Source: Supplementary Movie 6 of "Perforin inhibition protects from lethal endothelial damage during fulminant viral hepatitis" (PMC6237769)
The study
The authors transfer ovalbumin-specific CD8 T cells (OT-I) into mice, infect the mice with a recombinant adenovirus that targets hepatocytes, and study how the T cell response affects the liver and its blood vessels.

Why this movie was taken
It is the antigen-positive condition of a pair. The mouse received 7x10^6 OT-I cells and 1x10^9 PFU of AdTOL (encodes tdTomato, ovalbumin and luciferase; the main figure legend says AdGOL, the GFP version) and was filmed 3 days later. The control, Supplementary Movie 5, used AdTL, without ovalbumin. The liver of the anaesthetised mouse was exposed, touched to a glass slide and filmed by epifluorescence. Fluorescent anti-GP1bβ antibody (2 µg, i.v.) labels platelets so that blood flow can be followed. The single panel is shown in green; the dye is not named and the diffuse green background is not explained. No scale bar, clock or frame interval is given.

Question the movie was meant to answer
How does blood move through the liver sinusoids in this condition, across the field and over time?

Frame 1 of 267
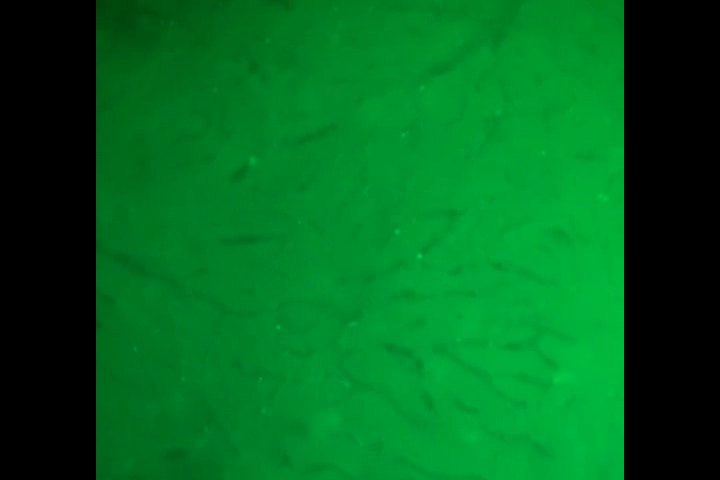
This is the surface of a living mouse liver, where plates of hepatocytes are separated by sinusoids, capillary-width channels lined by fenestrated endothelium. Blood normally enters from portal venules and hepatic arterioles, percolates under low pressure through this interconnected mesh and drains into central venules. Because the channels are barely wider than a blood cell, swollen hepatocytes, adherent leukocytes or clots can readily obstruct them. Here the adenovirus makes hepatocytes express ovalbumin, so OT-I cells can recognise them; the movie tests whether perfusion persists three days into that encounter.

The hepatocyte tissue gives a diffuse glow, probably from autofluorescence or spread label, and the vessels stand out as darker tracks, probably because haemoglobin in packed red cells absorbs light. These tracks form isolated segments and a few branching groups rather than an even mesh, with large areas showing no resolvable channel. That could mean many sinusoids are compressed or poor in red cells, but shallow focus and haze could also hide them. GP1bβ-labelled platelets appear as scattered points, some on or beside dark tracks, with a few brighter spots that may be small clusters. No large platelet plug is evident. A single frame cannot separate circulating platelets from arrested ones, so flow remains undetermined.

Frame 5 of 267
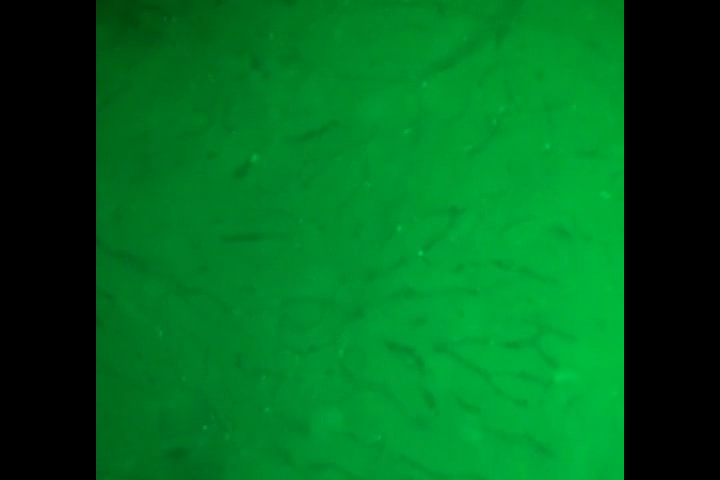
Blood is moving through part of this sinusoidal bed, unevenly and along more than one route. One platelet or small platelet cluster leaves the junction where several dark tracks meet and follows a curved, faint channel. It covers most of its distance in the first step, then advances by less than a channel width per frame. A second, on the far side of the faint loop beside that junction, climbs the loop's outer limb to the corner facing one long dark track and then drops out of view, having either entered that track or left the focal plane. These diverging paths suggest that local pressure differences steer flow in each segment. Without a frame interval, their speeds cannot be called slow or fast.

Several other GP1bβ-positive spots shift only with the tissue, so those platelets are probably adherent or trapped. Near the loop, the end of the long dark track fades, as if its red-cell column had passed on and left plasma, whereas most dark segments keep their shape. Those could hold stalled red cells or a steady stream, which this contrast cannot distinguish. Perfusion therefore persists in at least some channels, but how much is lost elsewhere remains open.

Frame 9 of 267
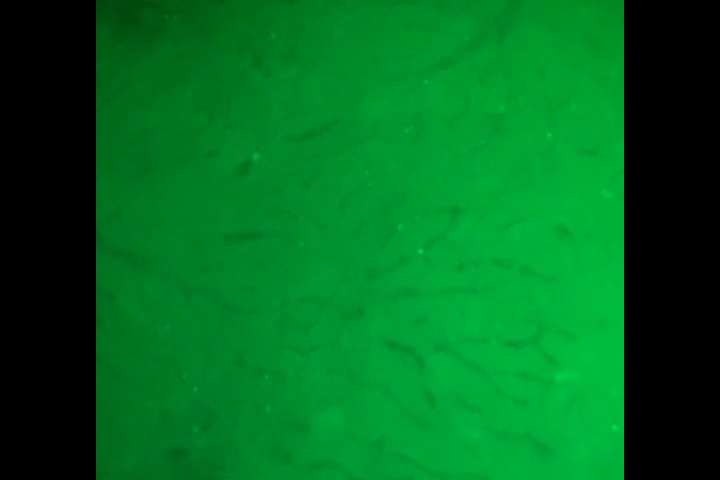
Red cells are passing through this bed in intermittent trains, so some channels alternate between cell-filled and plasma-filled. The long track leading toward the faint loop thins further, then darkens again and now reaches closer to the loop. Meanwhile, the loop's upper limb darkens toward the junction as its outer side fades. This refilling supports the earlier reading of a red-cell gap and suggests that flow is being redistributed among the loop's branches.

A platelet spot, probably the one already in the curved channel, leaps about two channel widths farther from the junction, advances once more and disappears, as that channel also loses contrast, probably because its red cells moved on. Two platelets below the long track show how uneven transport is: one inches along, while another seems to advance slowly, jump and then almost stop, although its identity across the jump is uncertain. Narrow lumens, adherent cells or weak pressure gradients could explain such pauses. Several platelets, including the bright one on the branch above the junction, stay put, and many dark segments remain unchanged, so their flow is still unresolved.

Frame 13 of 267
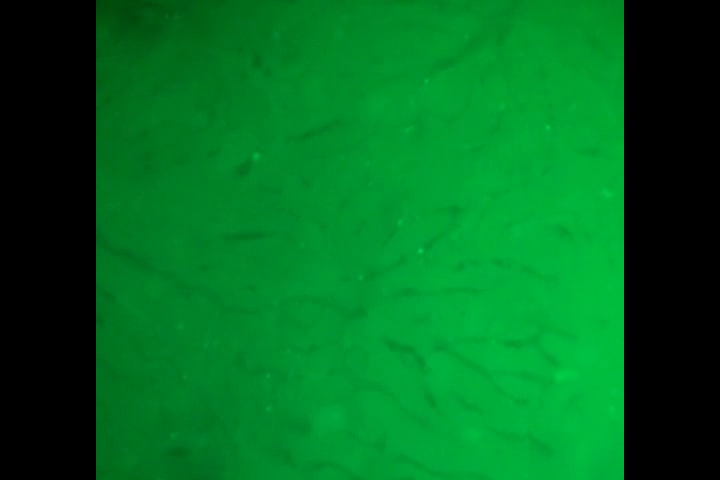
Red cells refill most of the long channel: its dark column becomes more continuous and lengthens toward the loop, stopping at a small pale gap. A platelet spot on the loop's upper limb runs away from the junction into that gap, lingers and disappears as the column beyond it lengthens. The refilling therefore fits red cells following plasma outward from the loop, and it strengthens the idea of intermittent red-cell trains.

Flow below this channel is uneven. One platelet barely moves, leaps toward the loop, then slows and dims; a second creeps alongside the long track, while a third drifts in nearly the opposite direction. They probably lie in separate channels, so their opposite headings need not mean fluctuating pressure. A temporary obstruction could explain the stop-and-go platelet, but no obstructing cell or clot is visible.

Another platelet appears at the lower end of the branch above the junction and holds its place, though too briefly to show firm adhesion. The bright platelet farther up that branch remains fixed, and most dark segments elsewhere are unchanged.

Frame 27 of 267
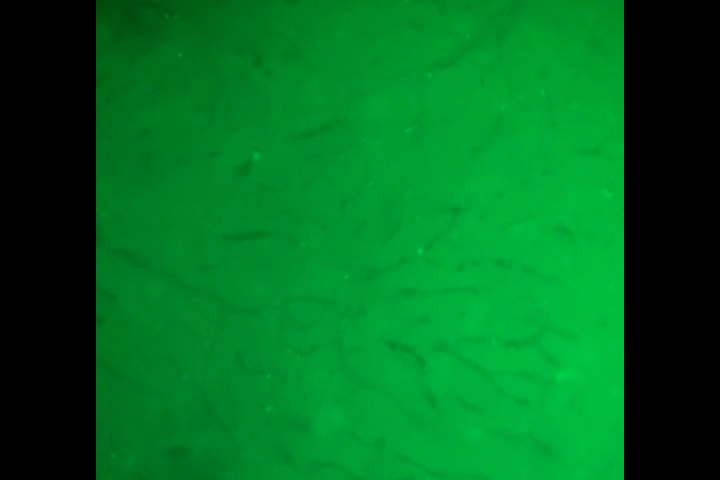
Red cells reoccupy the curved channel below the junction, probably the one that had emptied earlier, so its loss of contrast was a gap in cell supply rather than closure. Its upper stretch darkens and joins the already visible lower part within a few frames. The filling direction is unclear. By the end, the junction and adjoining loop limb pale, as if a plasma gap were now there, while a faint side branch appears below the long channel.

Platelets reveal how slow some of this flow is. The platelet at the lower end of the branch above the junction creeps away and then almost stops, showing that it was not firmly adherent. Another, far up on the opposite side of that branch, advances steadily, with a faint dark track behind it that may be following red cells. The bright platelet on the branch and several others stay fixed, so moving and arrested platelets coexist. The cause of the slow flow remains unseen.

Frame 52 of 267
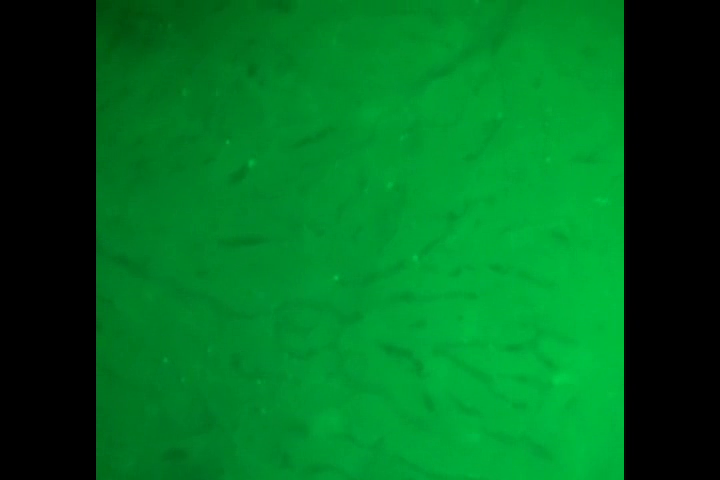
The junction sends a burst of platelets into the small circuit, which shows the direction of flow. From about frame 28 several platelets leave the junction along the loop's upper limb at roughly a channel width per frame; others appear in the curved channel, farther from the junction. Two more then cross the loop, one through its interior and one along its outer limb, both heading for the corner facing the long channel at less than half that speed. Neighbouring sinusoids fed from one point therefore carry plasma at very different speeds.

Red cells alternate with these platelets. The upper limb pales as the burst passes, then darkens and stays continuous with the junction; the curved channel pales and later partly darkens. Platelets thus show up where red cells are sparse, so pale stretches of these channels are probably open, plasma-filled lumens.

Outside the circuit, the platelet near the branch above the junction stays almost stopped, then creeps slightly farther, while two below the long track stay fixed, suggesting adhesion or near-stagnant flow. Over the last few frames the whole liver jumps by almost a channel width, probably with a breath. Most lower-branch columns persist, their flow unresolved, and no large platelet plug appears.

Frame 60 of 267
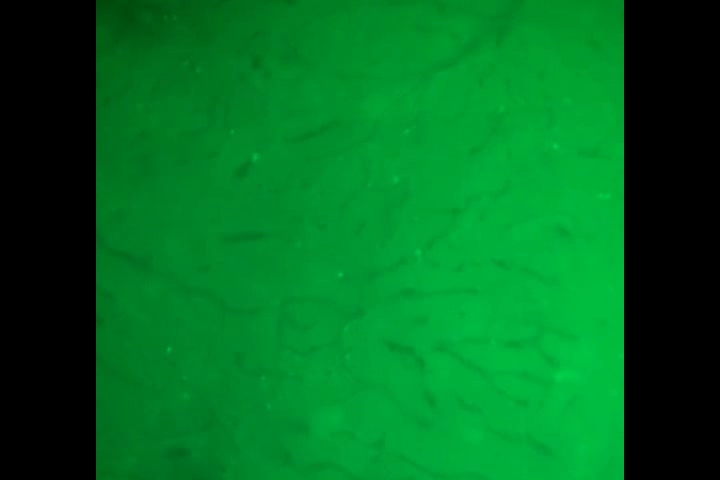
Another plasma gap passes through the small circuit in the direction already seen, away from the junction. The curved channel below the junction loses its dark red-cell column, and a platelet appears first near the junction, then a bright streak lines the channel's upper bend with another spot lower down. If these are the same or successive platelets, plasma is running from the junction into the curved channel. At the same time the loop's outer limb darkens, so red cells probably favour that branch while platelet-bearing plasma takes the other.

On the branch above the junction, the red-cell column extends farther beyond the fixed bright platelet, while the stretch next to that platelet thins. The platelet therefore does not fully block the lumen, if it lies in that channel. A nearby short channel fades, darkens and fades again as the liver settles back from its jump, so focus may contribute there. Farther across, one platelet creeps steadily, slightly faster than the tissue shift. Many lower columns persist, their flow still unresolved.

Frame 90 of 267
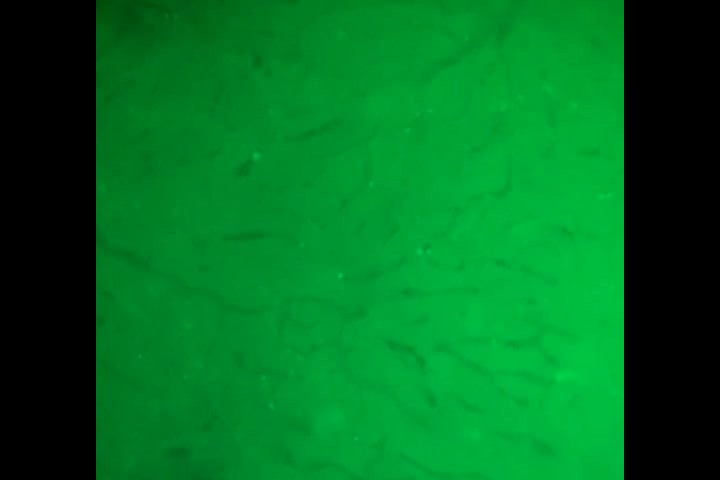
Red cells advance along the branch above the junction, carrying its dark column around a distant bend that was barely outlined before. Closer to the fixed bright platelet the column later thins, and a compact dark body appears beside it, probably a few red cells held up there. The platelet may mark a partial narrowing, but it could also lie against an adjacent wall.

Farther across, the creeping platelet keeps a nearly constant slow pace in one direction, and a short dark segment becomes clearer behind it. This strengthens the idea that red cells follow it, so this channel is slow but open. In contrast, a bright platelet on the other side of the branch holds still, then dims, shifts and vanishes, having either detached or left focus.

In the small circuit, red cells refill the curved channel, fade and partly return, while the loop's outer limb finally pales. Perfusion still alternates between connected branches. Many lower columns persist, and no large platelet plug is visible.

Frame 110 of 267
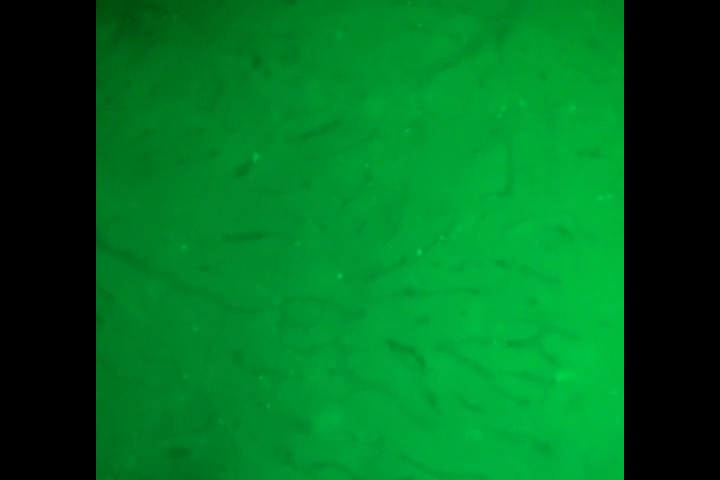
The red cells held up beside the fixed bright platelet on the branch above the junction are released. Their compact body disappears as a narrow dark column forms beyond the platelet, and a second platelet creeps away from it toward the distant bend, with red cells apparently trailing behind. Blood in this branch therefore moves away from the junction, and the fixed platelet at most impedes flow. Ahead of this slow train, the near limb of the bend pales while the far limb stays dark, so a plasma gap probably separates successive red-cell groups.

Across the tissue, a platelet passes the end of a short channel, quickly at first and then almost stopping. In the small circuit, the curved channel and loop's outer limb darken again, then the curved channel's upper bend and the junction pale. A few platelets gather beyond the bend, too briefly to call a clot. Many lower columns persist, so the bed remains a mix of slow, pulsed and possibly stalled segments.

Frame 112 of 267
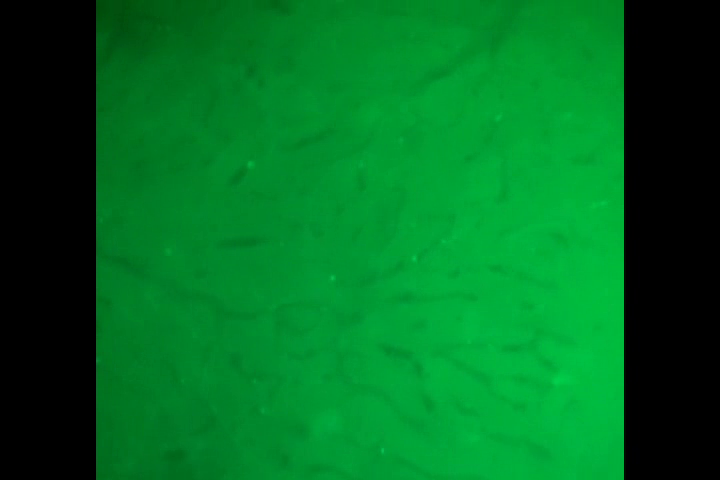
The liver makes the same quick jump as at frames 50–52, about 60 frames later, so it is probably being moved by breathing. If so, the breaths offer a rough clock: the pauses and arrests seen so far have lasted between a fraction of a breath and about two breaths. Because the jump displaces and slightly defocuses the tissue, this two-frame interval says little about flow.

Two of the platelets gathered beyond the distant bend disappear during the jump, either having moved on or having blurred; the one that remains has held the same place in the tissue since the start. The gathering had therefore not grown into a clot. The bend's red-cell column keeps its position on the far limb. On the branch above the junction, the second platelet creeps little, if at all, once tissue motion is discounted.

Across the tissue, the platelet that had almost stopped beyond the short channel jumps ahead by more than the local tissue shift, showing that its arrest was temporary. Among the lower columns, one spot is displaced farther along its track, but as it is carried with the jump it does not show moving plasma. Most of those columns remain unchanged and unresolved.

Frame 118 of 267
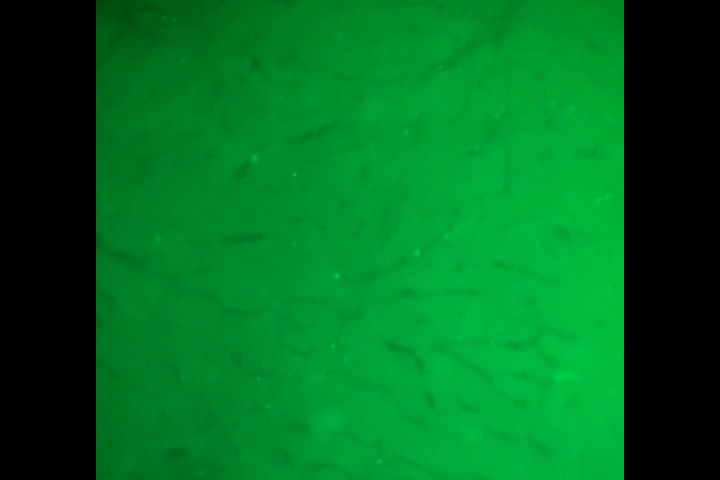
As the liver settles back from the jump, blood alternates again in the small circuit. The loop's upper limb darkens until its red-cell column joins the junction, while the curved channel's upper bend pales and one platelet, then a second with a faint streak, appears along it. Red cells again occupy the loop while platelet-bearing plasma runs into the curved channel, supporting pulsed sharing of a limited inflow.

The lower fan of dark columns shows no such alternation. A small spot on its upper track drifts back toward the fan's convergence, but it only retraces the displacement made during the jump, as it did after the previous one, so it does not report plasma flow. Below the fan, nearer the lower edge, a platelet first stays put, then advances while a red-cell column becomes clearer beside it, as if a brief hold-up had eased; that channel is open.

On the branch above the junction, the second platelet nearly stops, so outflow past the fixed one has slowed. Across the tissue, the platelet beyond the short channel keeps creeping away and dims. The fan's dark columns persist unchanged, which fits halted red cells, though a steady stream could look alike.

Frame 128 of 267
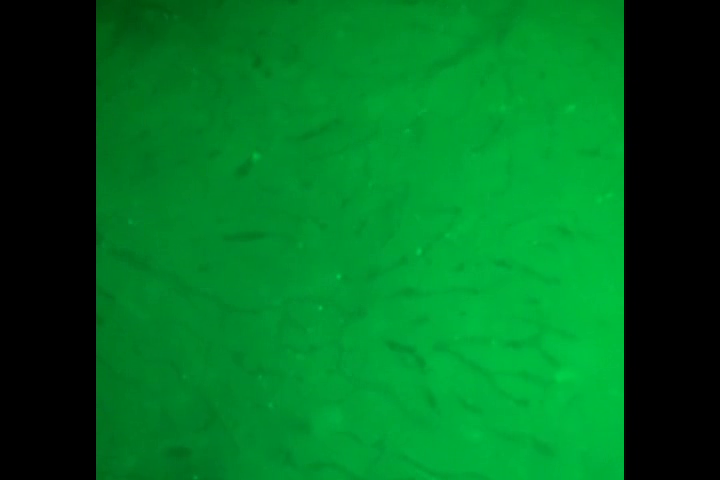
The junction again acts as a feeding point. A platelet appears there, travels along the loop's upper limb at about a channel width per frame and runs straight on into the long channel as a faint streak. Its path matches the earlier burst, so the loop's upper limb drains outward into the long channel. Outflow into the curved channel and the branch above was already indicated, so these branches probably share one supply, perhaps from a deeper inflow vessel.

A second platelet follows into or just beside the upper limb, then almost stops while the long channel ahead stays dark and becomes more continuous. Others creep through the loop's interior and outer part toward the same outlet, several times more slowly than the first. Speed therefore varies greatly among neighbouring platelets without a visible plug. As platelets clear from the curved channel, red cells faintly outline it again. Across the tissue, another platelet keeps creeping away. Many lower columns remain unchanged, their flow unresolved.

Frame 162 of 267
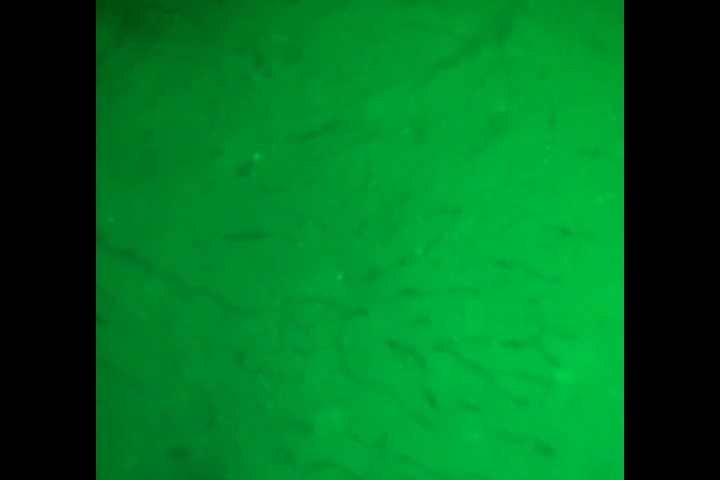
Inflow through the junction keeps being shared among its outlets in pulses, without a clear overall rise. The curved channel darkens early, is interrupted by a bright platelet streak at its upper bend, becomes pale along that stretch for several frames and ends as a continuous red-cell column, while the long channel stays dark toward the field edge. The platelet on the loop's upper limb barely advances before disappearing, whereas one above the long channel's far end creeps steadily outward, in the direction of flow inferred earlier.

The large vessel also carries blood. A small group of platelets runs along it away from the circuit over frames 152–155, at about a channel width per frame.

On the branch above the junction, red cells still line the stretch beyond the fixed bright platelet, where the second platelet stays nearly still, but the column at the distant bend fades away. Red cells there have probably moved on without being replaced, so this route is poorly supplied; the second platelet's late fading could be focus. Toward the large vessel, one short channel darkens then fades as another appears. Many lower columns persist, so perfusion remains patchy, with stasis there unproven.

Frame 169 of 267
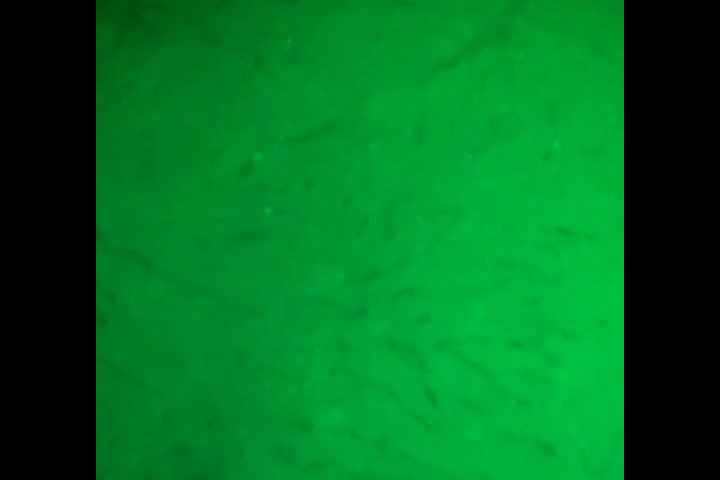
Blood keeps creeping through a few sinusoids, but this interval says little about the small circuit. The loop, curved channel, long channel and branch to the distant bend all lose contrast almost at once, and the fixed platelet above the junction blurs in place. That is best explained by the liver moving to a different focal depth, not by simultaneous emptying, and it warns against reading flow from fading shared by many channels.

Sharper platelets now reveal movement elsewhere. One above the long channel inches steadily away from the junction while a bright adherent platelet nearby stays put. Far across the tissue, another creeps toward the large vessel with a compact dark body behind it, probably red cells following, and a neighbour drifts the same way. A small dark body beside the curved channel stays still: perhaps halted red cells, or a vessel cut across by the new plane. Many lower columns persist, with their flow unresolved.

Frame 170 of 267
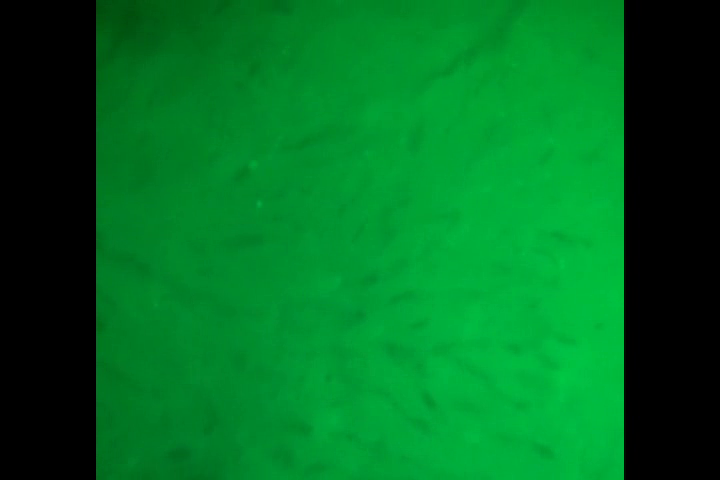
The liver jumps again in this single step, about 60 frames after the last jump, so this is probably the next breath and most of the differences are not changes in flow. The lower columns blur together yet keep their arrangement, while the large vessel and a few short channels near it become more distinct. Red cells need not have left the first or entered the second.

Two platelets move independently. The one above the long channel advances against the local tissue shift, closing on the bright adherent platelet, which moves with the tissue and the dark body beside it. Plasma is therefore probably still flowing there, past or near an arrested neighbour. A faint spot also appears beside the long channel, perhaps a platelet arriving or one brought into focus.

Far across the tissue, the platelet heading toward the large vessel dims but is still faintly visible, about one channel width farther along, while the compact dark body behind it remains. Flow in that channel therefore continues through the jump.

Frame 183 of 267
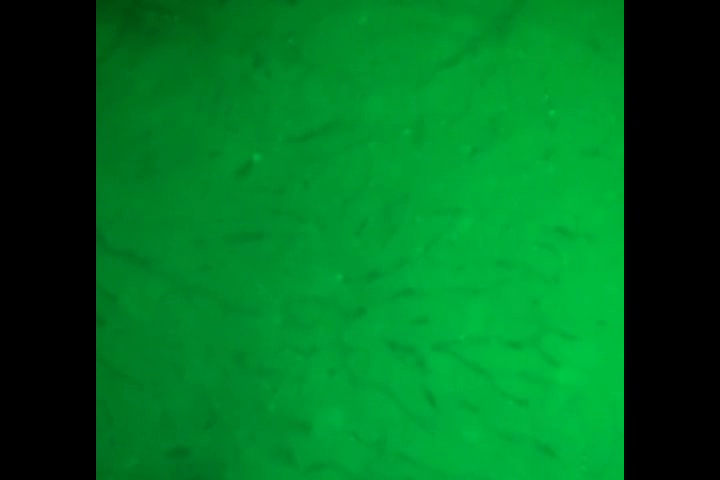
The small circuit regains its red-cell pattern as the focus recovers. The loop, long channel and lower columns return in nearly their former arrangement, which supports reading their shared fading as a focal change, not emptying. The curved channel then shows a local pulse: its upper stretch pales and later darkens, while a platelet appears briefly at the junction in between. Above it, the red-cell column extends back until it meets the fixed platelet, and that platelet still has not gathered a visible plug.

Platelets elsewhere separate slow plasma flow from arrest. Far across the tissue, one creeps steadily outward, well beyond the tissue shift, and another near the far edge seems to advance faster. Several platelets near them stay put.

The platelet closing on the bright adherent one above the long channel disappears early, having passed, or left focus, without visibly joining it. The dark body beside the adherent platelet persists, probably halted red cells. Many lower columns remain unresolved.

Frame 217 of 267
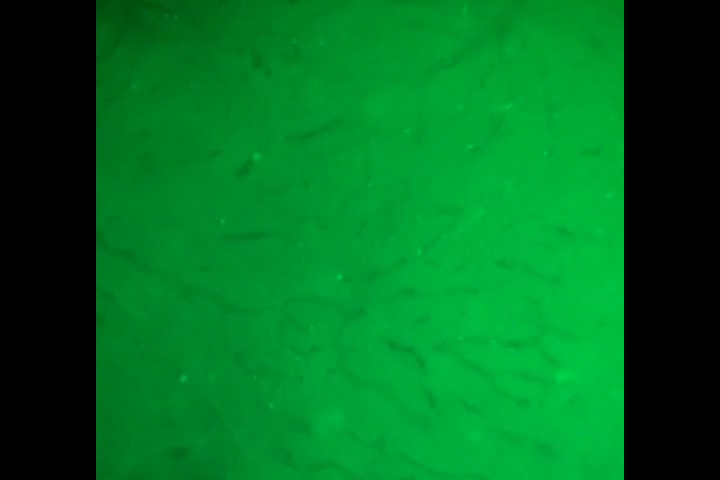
Plasma and red cells still alternate through the small circuit, and several platelets now drain through its loop. Some creep along the outer limb and others through the loop's interior, all toward the corner facing the long channel, at less than half a channel width per frame. Over the same interval red cells fill the curved channel, which pales as platelets pass down it and then partly refills. The upper limb stays mostly dark, so red cells and platelet-rich plasma are probably partitioning at the branches.

On the branch above the junction, a thin red-cell column again extends from the fixed platelet toward the distant bend. A bright platelet partway along holds its place as the column sharpens around it, so neither arrested platelet has visibly sealed this route.

Below the long channel, one platelet moves outward and then slows, while a neighbour stays fixed throughout. Another creeps outward past the bright adherent platelet, whose neighbouring dark body persists. Better focus may contribute to the higher platelet count. Most columns in the lower fan remain unchanged, their flow unresolved.

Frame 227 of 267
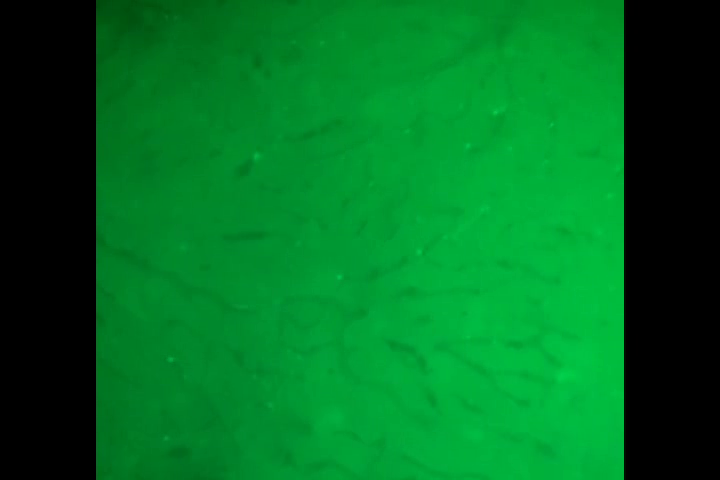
Platelet-bearing plasma now crosses most of the small circuit outward. One platelet, if it is a single platelet throughout, appears at the junction, follows the loop's upper limb at a fairly even pace, about a channel width or more per frame, and ends as a streak at the inner end of the long channel. That repeats the frame 128 route and strengthens the case for the junction as a feeding point. The small gap between limb and long channel, pale throughout, brightens as the platelet passes, so it is probably an open stretch that dips out of focus or holds few red cells.

Inside the loop, a second platelet moves toward the outer limb several times more slowly while that limb refills with red cells; the curved channel also darkens by the end. Neighbouring lumens therefore carry very different plasma speeds.

Below the long channel, a bright platelet creeps outward and quickens slightly while its neighbour stays fixed. Above it, another advances, then nearly stops and dims. The large vessel's column looks longer, but focus could contribute. Most lower columns remain unchanged, their flow unresolved.

